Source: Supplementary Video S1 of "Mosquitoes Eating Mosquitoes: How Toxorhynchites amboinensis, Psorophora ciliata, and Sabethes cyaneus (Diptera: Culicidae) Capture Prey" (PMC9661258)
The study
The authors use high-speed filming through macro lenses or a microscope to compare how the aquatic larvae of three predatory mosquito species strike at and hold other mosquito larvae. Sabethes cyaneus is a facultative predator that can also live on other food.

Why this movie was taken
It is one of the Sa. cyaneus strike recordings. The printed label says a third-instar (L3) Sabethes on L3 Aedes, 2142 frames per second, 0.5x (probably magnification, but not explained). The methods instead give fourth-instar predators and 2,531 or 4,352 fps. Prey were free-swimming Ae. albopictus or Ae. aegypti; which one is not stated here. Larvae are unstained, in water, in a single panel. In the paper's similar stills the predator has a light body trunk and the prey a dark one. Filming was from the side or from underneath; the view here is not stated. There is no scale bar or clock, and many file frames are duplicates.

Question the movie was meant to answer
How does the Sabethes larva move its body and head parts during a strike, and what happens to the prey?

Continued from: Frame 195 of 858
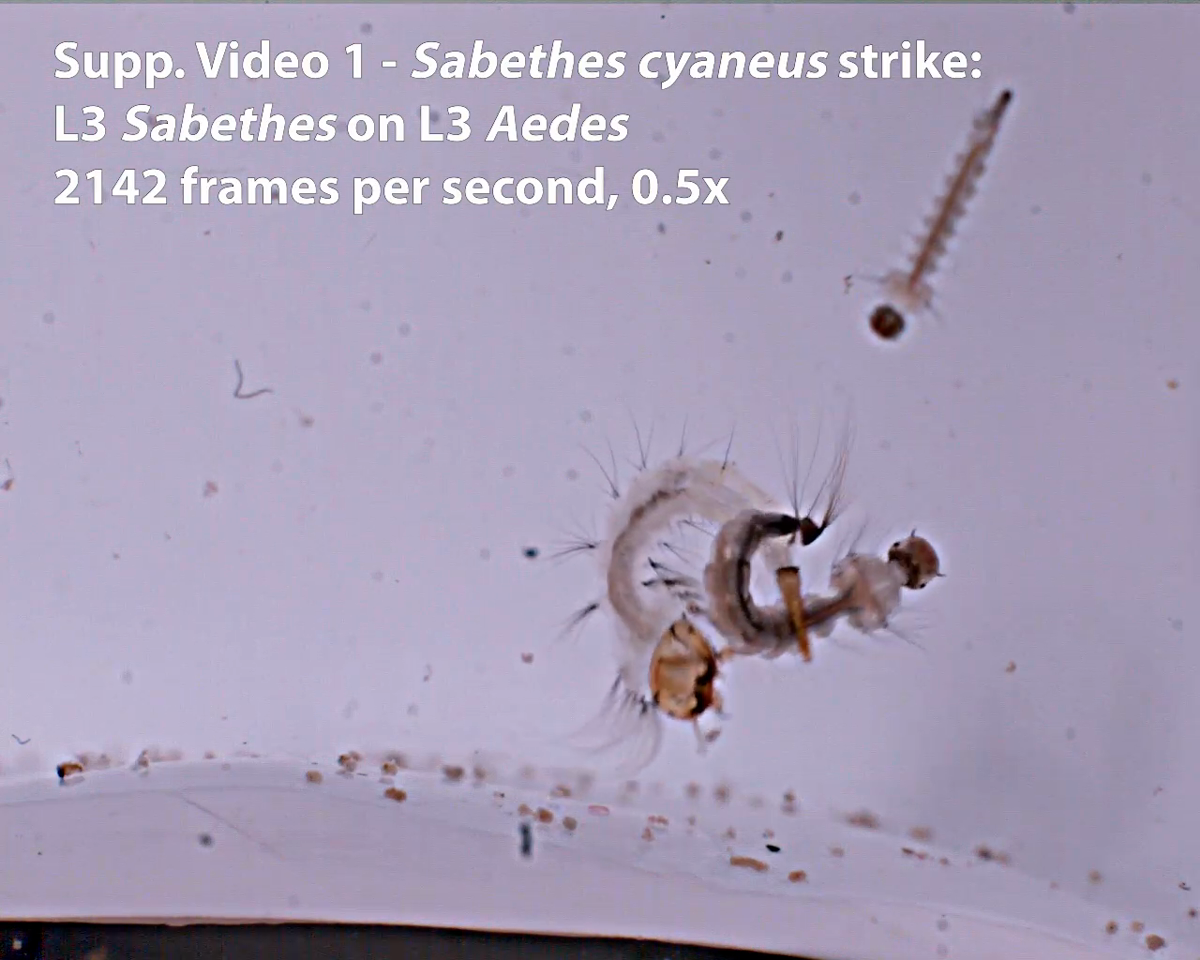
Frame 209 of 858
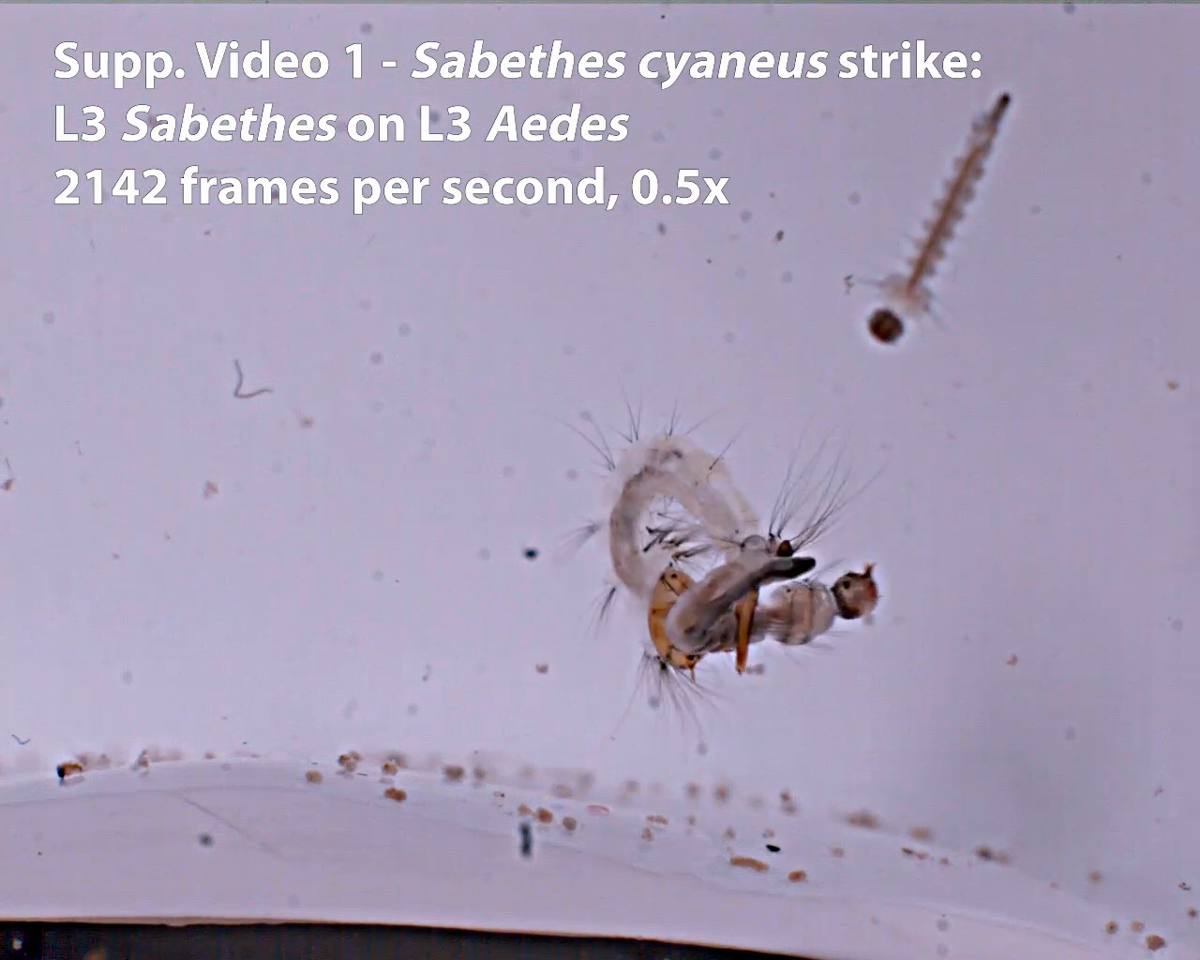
The Sabethes closes its pincer and traps the Aedes's folded abdomen between head and siphon. The head capsule swings further inward until it lies against or behind the prey's bend, while the siphon keeps sweeping toward it. Most of the closure comes early, then the movement slows sharply as the gap disappears, probably because the prey's body now resists further bending.

The siphon no longer slides noticeably along the prey: it keeps its place on the front half of the abdomen as siphon, thorax and head all travel by similar amounts toward the predator's mouth. The Aedes's head, which barely moved before, is now drawn in as well. This coupled movement strengthens the case that the siphon pushes the prey in, although a mouthpart pull could contribute. The mandibles and maxillae are hidden behind the abdomen, so a bite remains unproven.

The predator's thoracic setae, previously swept back, fan out as the head slows, consistent with drag easing. The Aedes's head turns further, but no effective escape stroke follows.

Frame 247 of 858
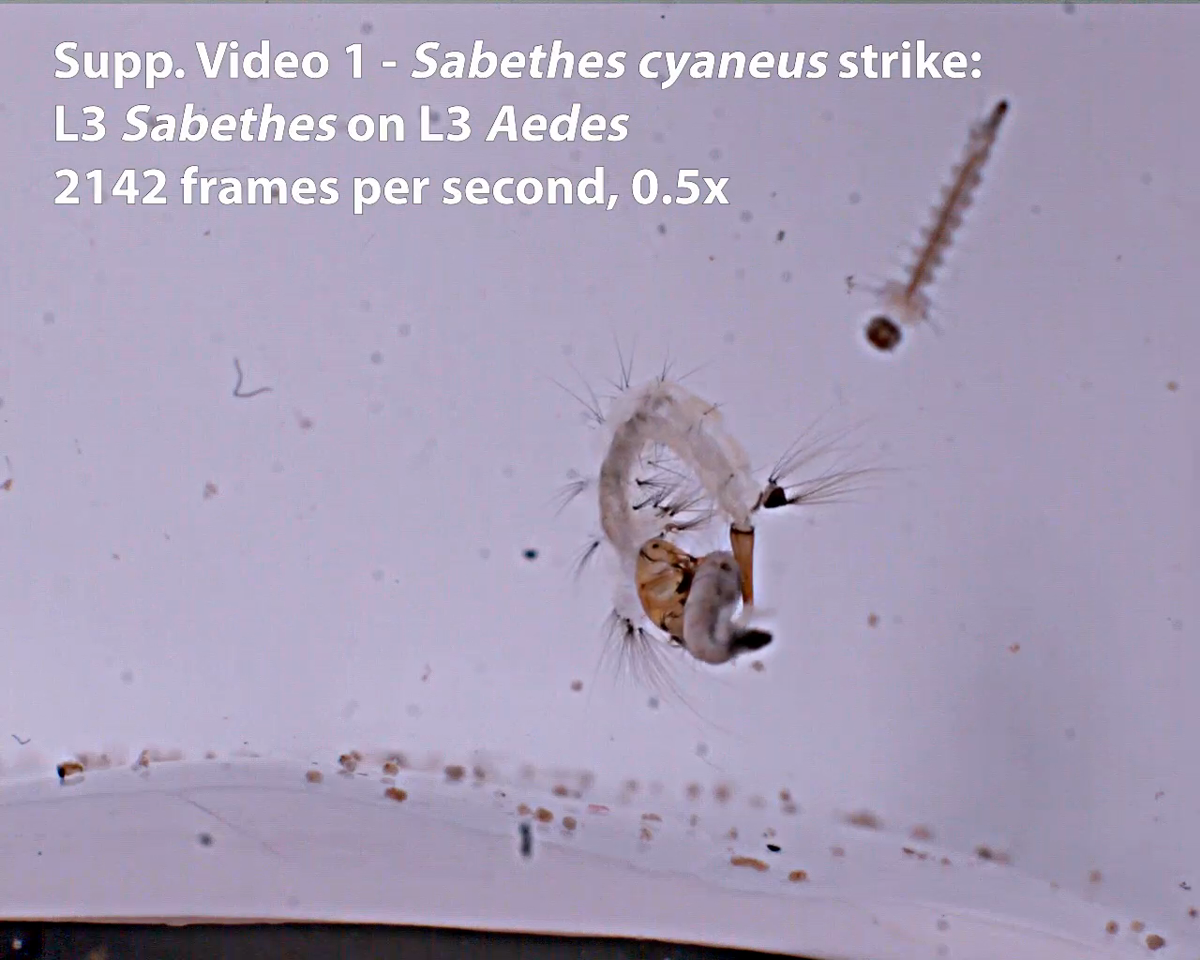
The Sabethes now appears to hold the Aedes at its mouth, while the prey thrashes around that point without leaving it. First the prey's head and thorax fold inward and pass out of sight behind its own abdomen. After a brief lull its tail swings away from the predator's rear trunk and curls beneath the siphon. This front-to-tail order resembles the earlier swimming stroke, so it is probably an active struggle, although twisting by the predator could contribute.

The predator's siphon backs away from its head late in the interval, and the trunk loop lengthens slightly, yet the prey's mid-abdomen stays against the mouth. That favours a mandible or maxilla grip over clamping by the siphon alone, and suggests the siphon's main job was delivery. Piercing is still not visible.

The predator's head capsule also rolls, showing more of its patterned surface, perhaps to adjust its hold or because the struggling prey pulls on it.

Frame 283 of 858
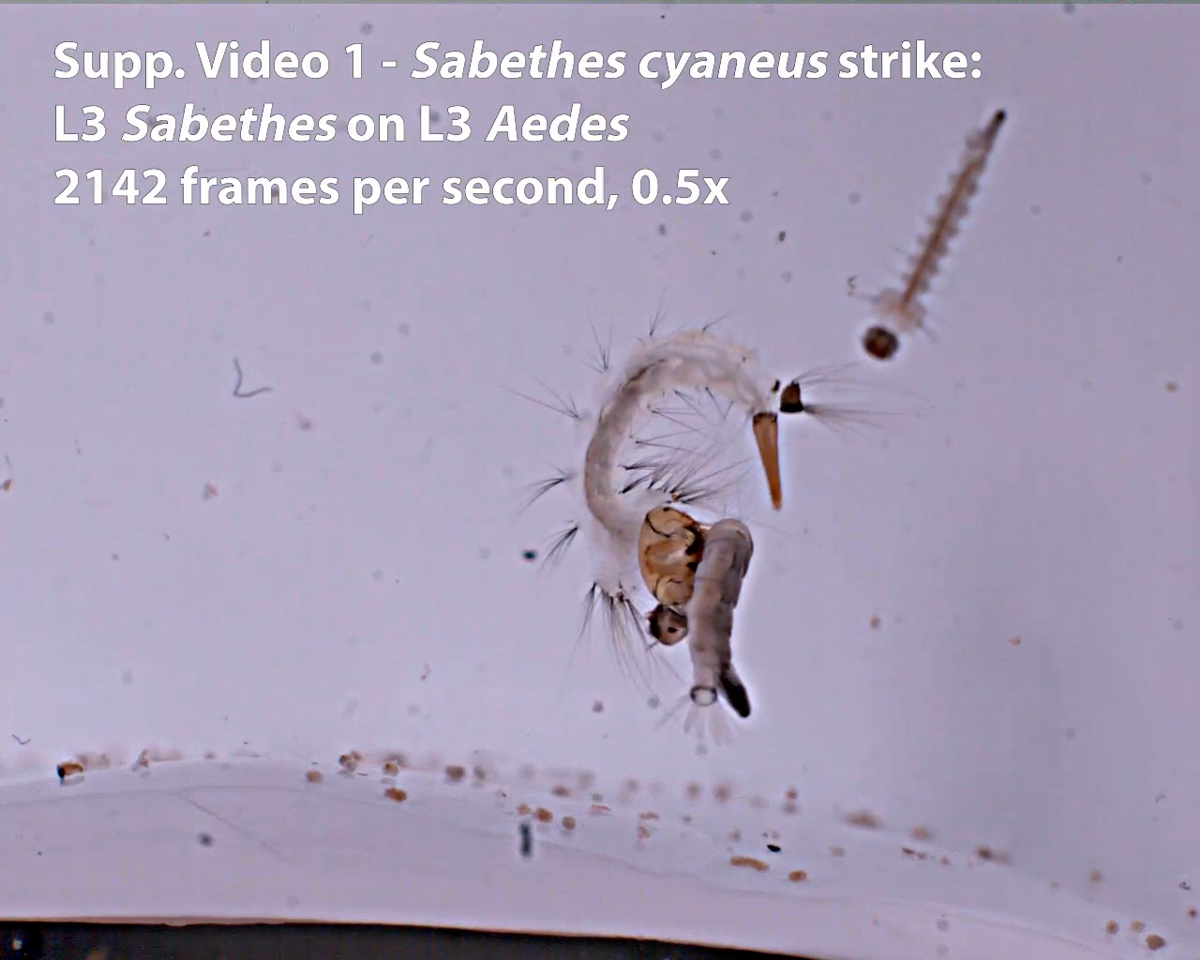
The Sabethes releases its siphon from the strike but keeps the Aedes, so its mouthparts are now almost certainly doing the holding. Its trunk opens from a closed loop to a C, slowly at first and then faster, and the siphon lifts clear of the prey. Muscles along the concave flank are probably relaxing, with body-fluid pressure and opposite muscles helping to straighten it. The anal setae swing round to trail behind the retreating tail.

The prey's folded mid-abdomen shifts along with the predator's head and stays pressed against it after the siphon leaves. This strengthens the case for a mandible or maxilla grip, though the bite itself remains hidden.

The Aedes first unbends its hooked tail quickly, then holds its rear abdomen nearly straight. Its head re-emerges beside the predator's head capsule, pointing the same way as its tail, so the body remains doubled over. The tail stroke has not freed it; whether the later stillness is exhaustion, injury or a pause cannot be told.

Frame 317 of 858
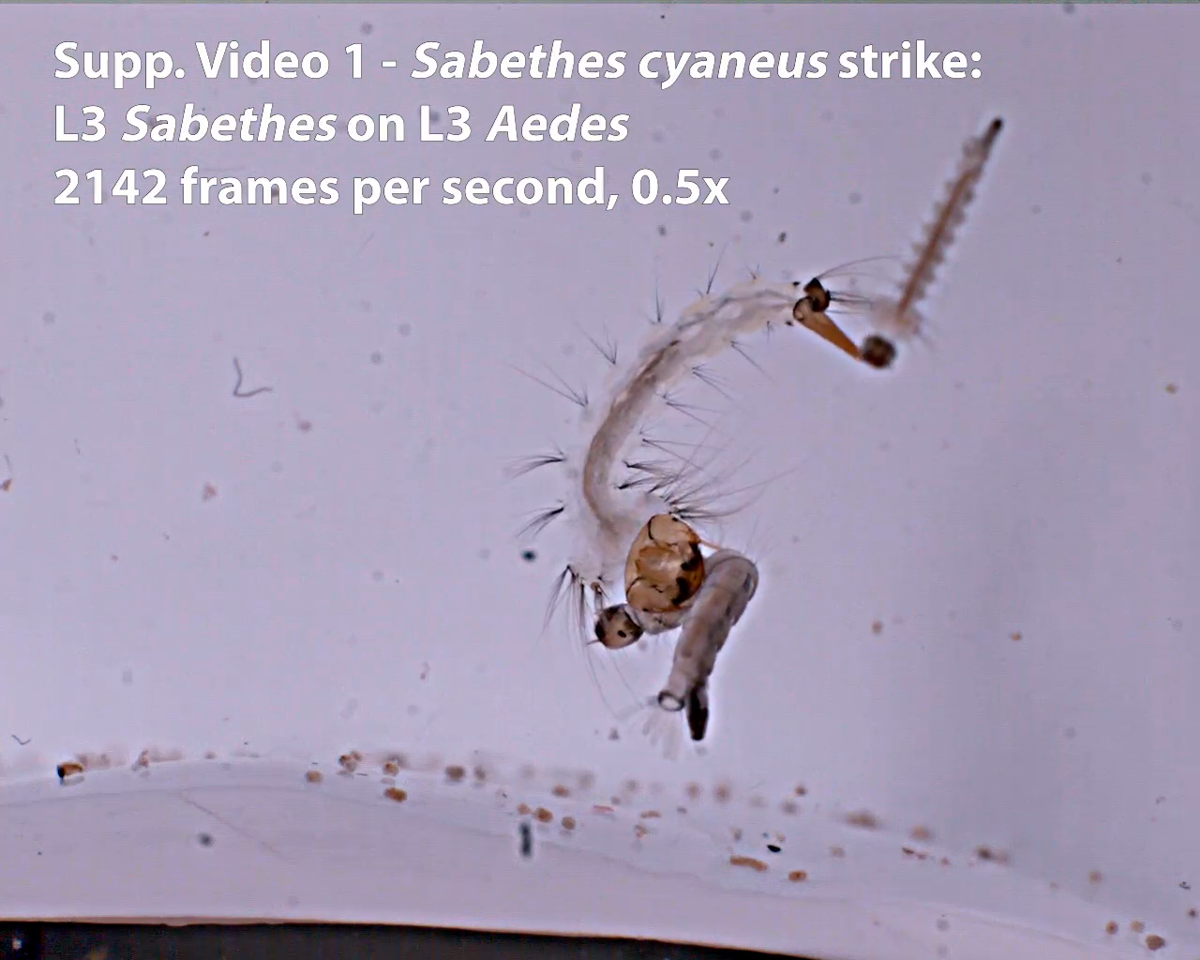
The Sabethes keeps extending its rear body while holding the Aedes only at its head, so retaining the prey no longer depends on the curled posture. The trunk opens steadily from a C into a shallow arc, the rear segments moving most and the front ones staying bent. The siphon swings well away from the prey, and its tip crosses the distant larva's head. That larva is out of focus and hardly moves, so this is probably overlap in depth rather than a second strike.

The predator's head capsule also begins to turn, by about 20 degrees, and the doubled prey turns the same way by about the same angle: its head and tail shift together while its folded mid-abdomen stays close to the mouth. With the rear abdomen still straight and no wave passing along it, this looks like passive carrying by the turning head rather than an escape stroke. A thin projection, possibly an antenna or a maxilla, shows between the head and the prey's fold, but its part in the grip is unproven.

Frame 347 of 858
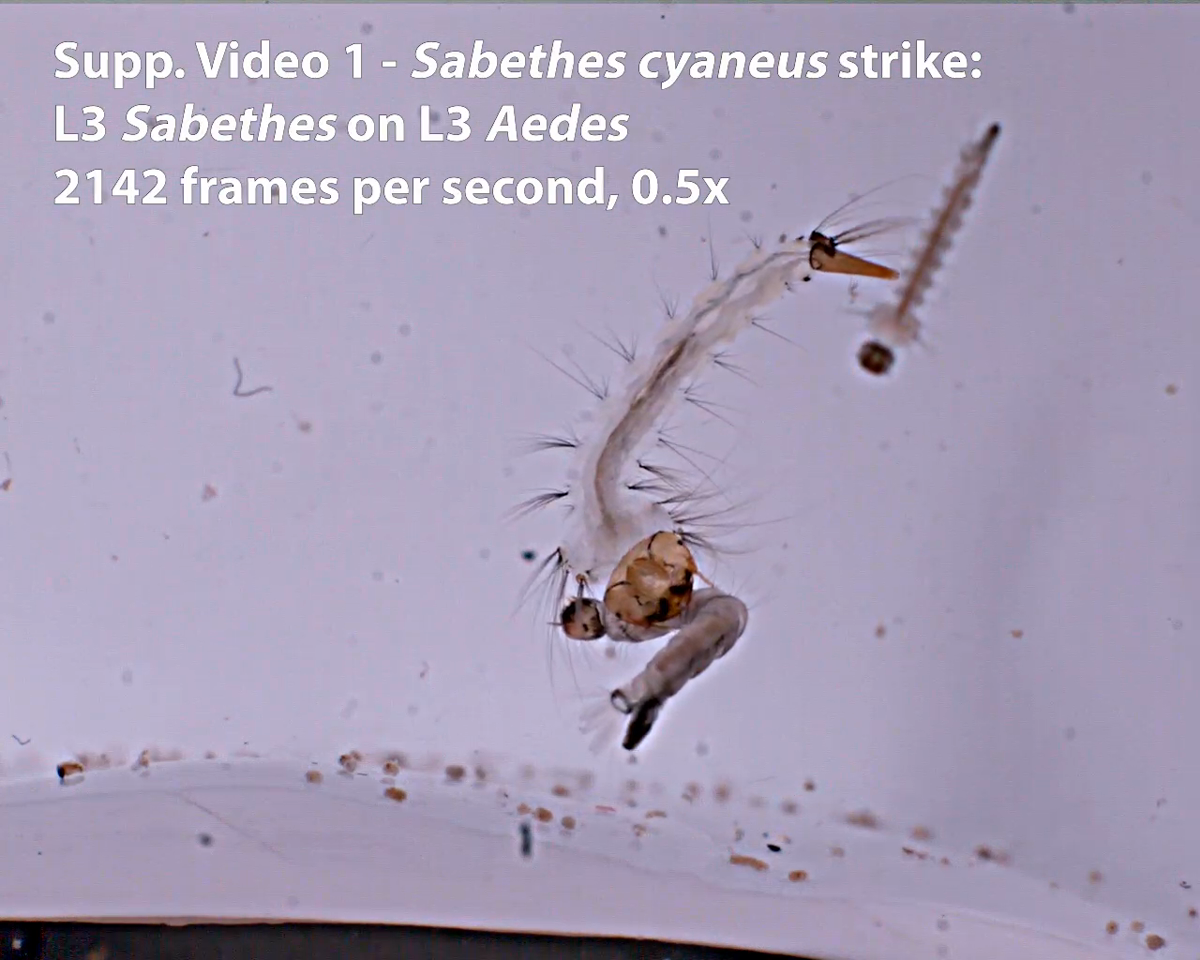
The Sabethes keeps uncurling and turning its head, carrying the trapped Aedes round with it. The head capsule turns its mouth side outward by about another 20 degrees, away from the concave side of the trunk, while the rear trunk flattens and the siphon swings the opposite way. Neck and front-trunk muscles may be straightening the front, but some of the turn could be recoil, since opening the tail against the water tends to rotate the head the other way.

The prey's doubled body turns in the same direction and somewhat farther, by nearly 30 degrees. This still supports passive carrying by a firm mouthpart grip, with some pivoting at the grip or a change of viewing angle adding the difference. The thin projection keeps spanning the gap to the fold, but whether it holds the prey is still unclear.

The Aedes shows no swimming wave. The distant larva barely moves as the siphon crosses it, again suggesting overlap in depth.

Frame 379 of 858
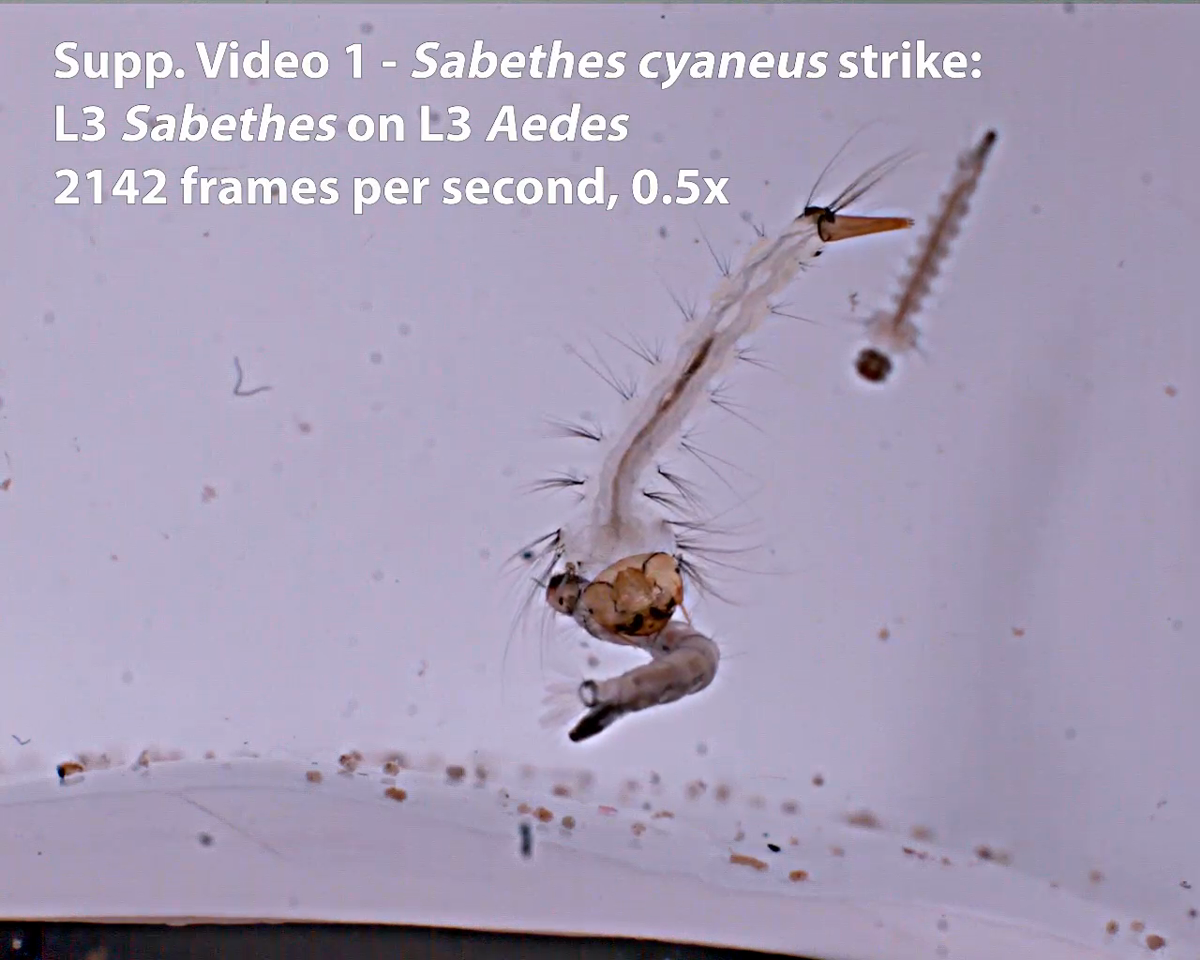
The Sabethes has nearly straightened its trunk, with the Aedes still held at its mouth. The bend is coming out of the middle and front trunk: the mid-trunk moves back toward the line between head and tail, and the siphon lifts slightly. The head capsule keeps turning, by about 25 degrees, so that its mouth side swings closer to the line of the trunk without yet reaching it. Trunk and neck muscles are probably realigning the body, perhaps with help from body-fluid pressure and the stretched cuticle.

The prey's head, fold and straight rear abdomen all turn with the capsule by roughly the same angle, keeping their arrangement. This smooth turn, with no wave along the prey, further supports passive carrying by a firm mouthpart grip. More of the prey's front abdomen now shows between the predator's head and the fold, probably because the view has changed. The thin projection turns with the capsule, so it belongs to the predator's head, but neither its role nor any piercing is visible.

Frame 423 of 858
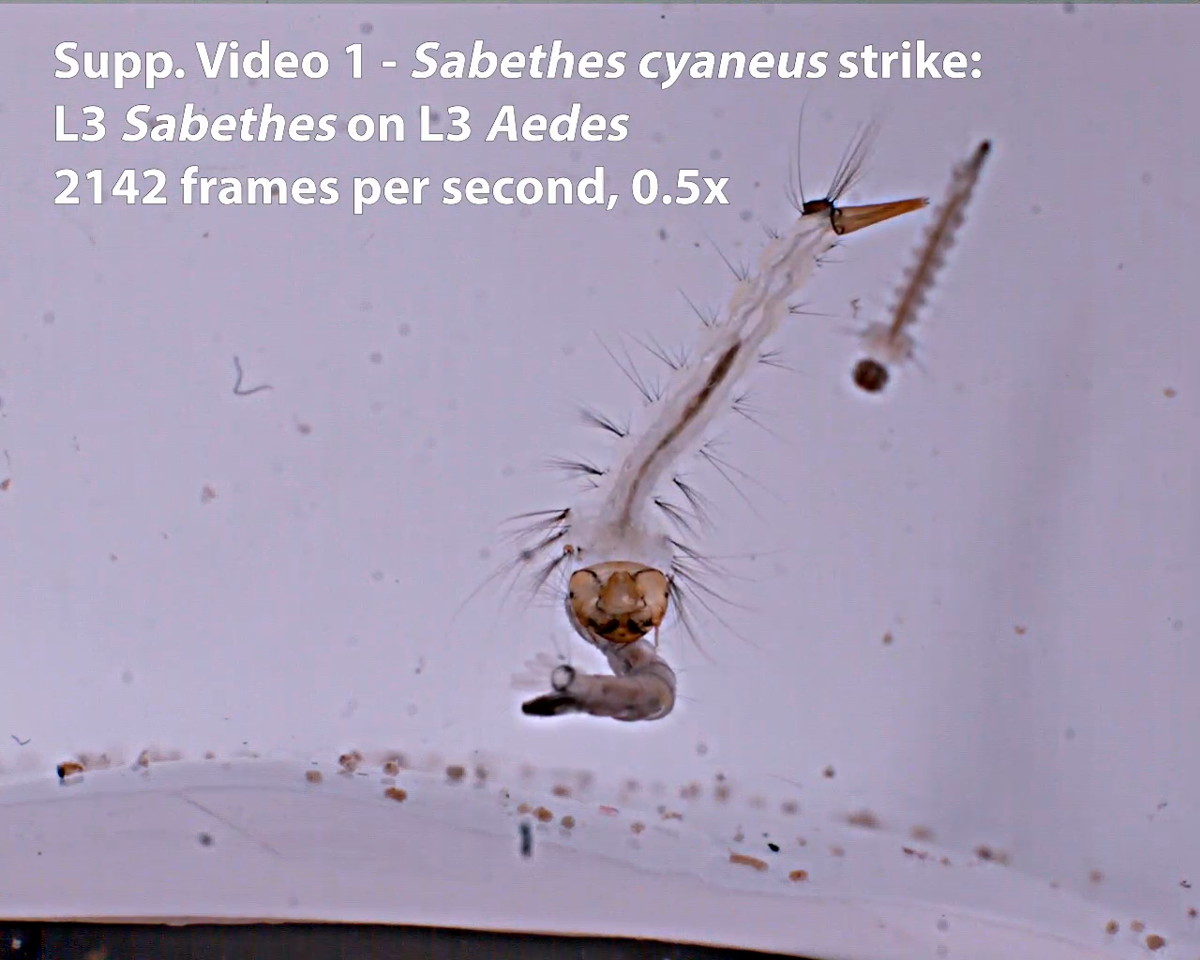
The Sabethes continues its recovery by swinging its head another 25 degrees or so across a nearly straight trunk, while the Aedes remains at its mouth. The turn runs at a steady pace that eases only mildly, so it is not yet finished. Neck muscles are probably bringing the capsule back into line, with water drag damping the movement. More of the front-trunk bend comes out too, and the siphon tilts up slightly.

The prey's fold and rear abdomen turn the same way by a similar amount, but the prey no longer moves quite as one piece with the predator's head. Its own head slides behind the capsule until it is almost hidden, while the fold comes to lie beneath the mouth. The predator may be rolling its head or drawing the prey's front body round, or the prey may be bending there; the hidden contact leaves this open.

The Aedes's exposed rear body still makes no swimming stroke. The mouthparts therefore keep their hold without the siphon's help, though feeding or piercing cannot be seen.

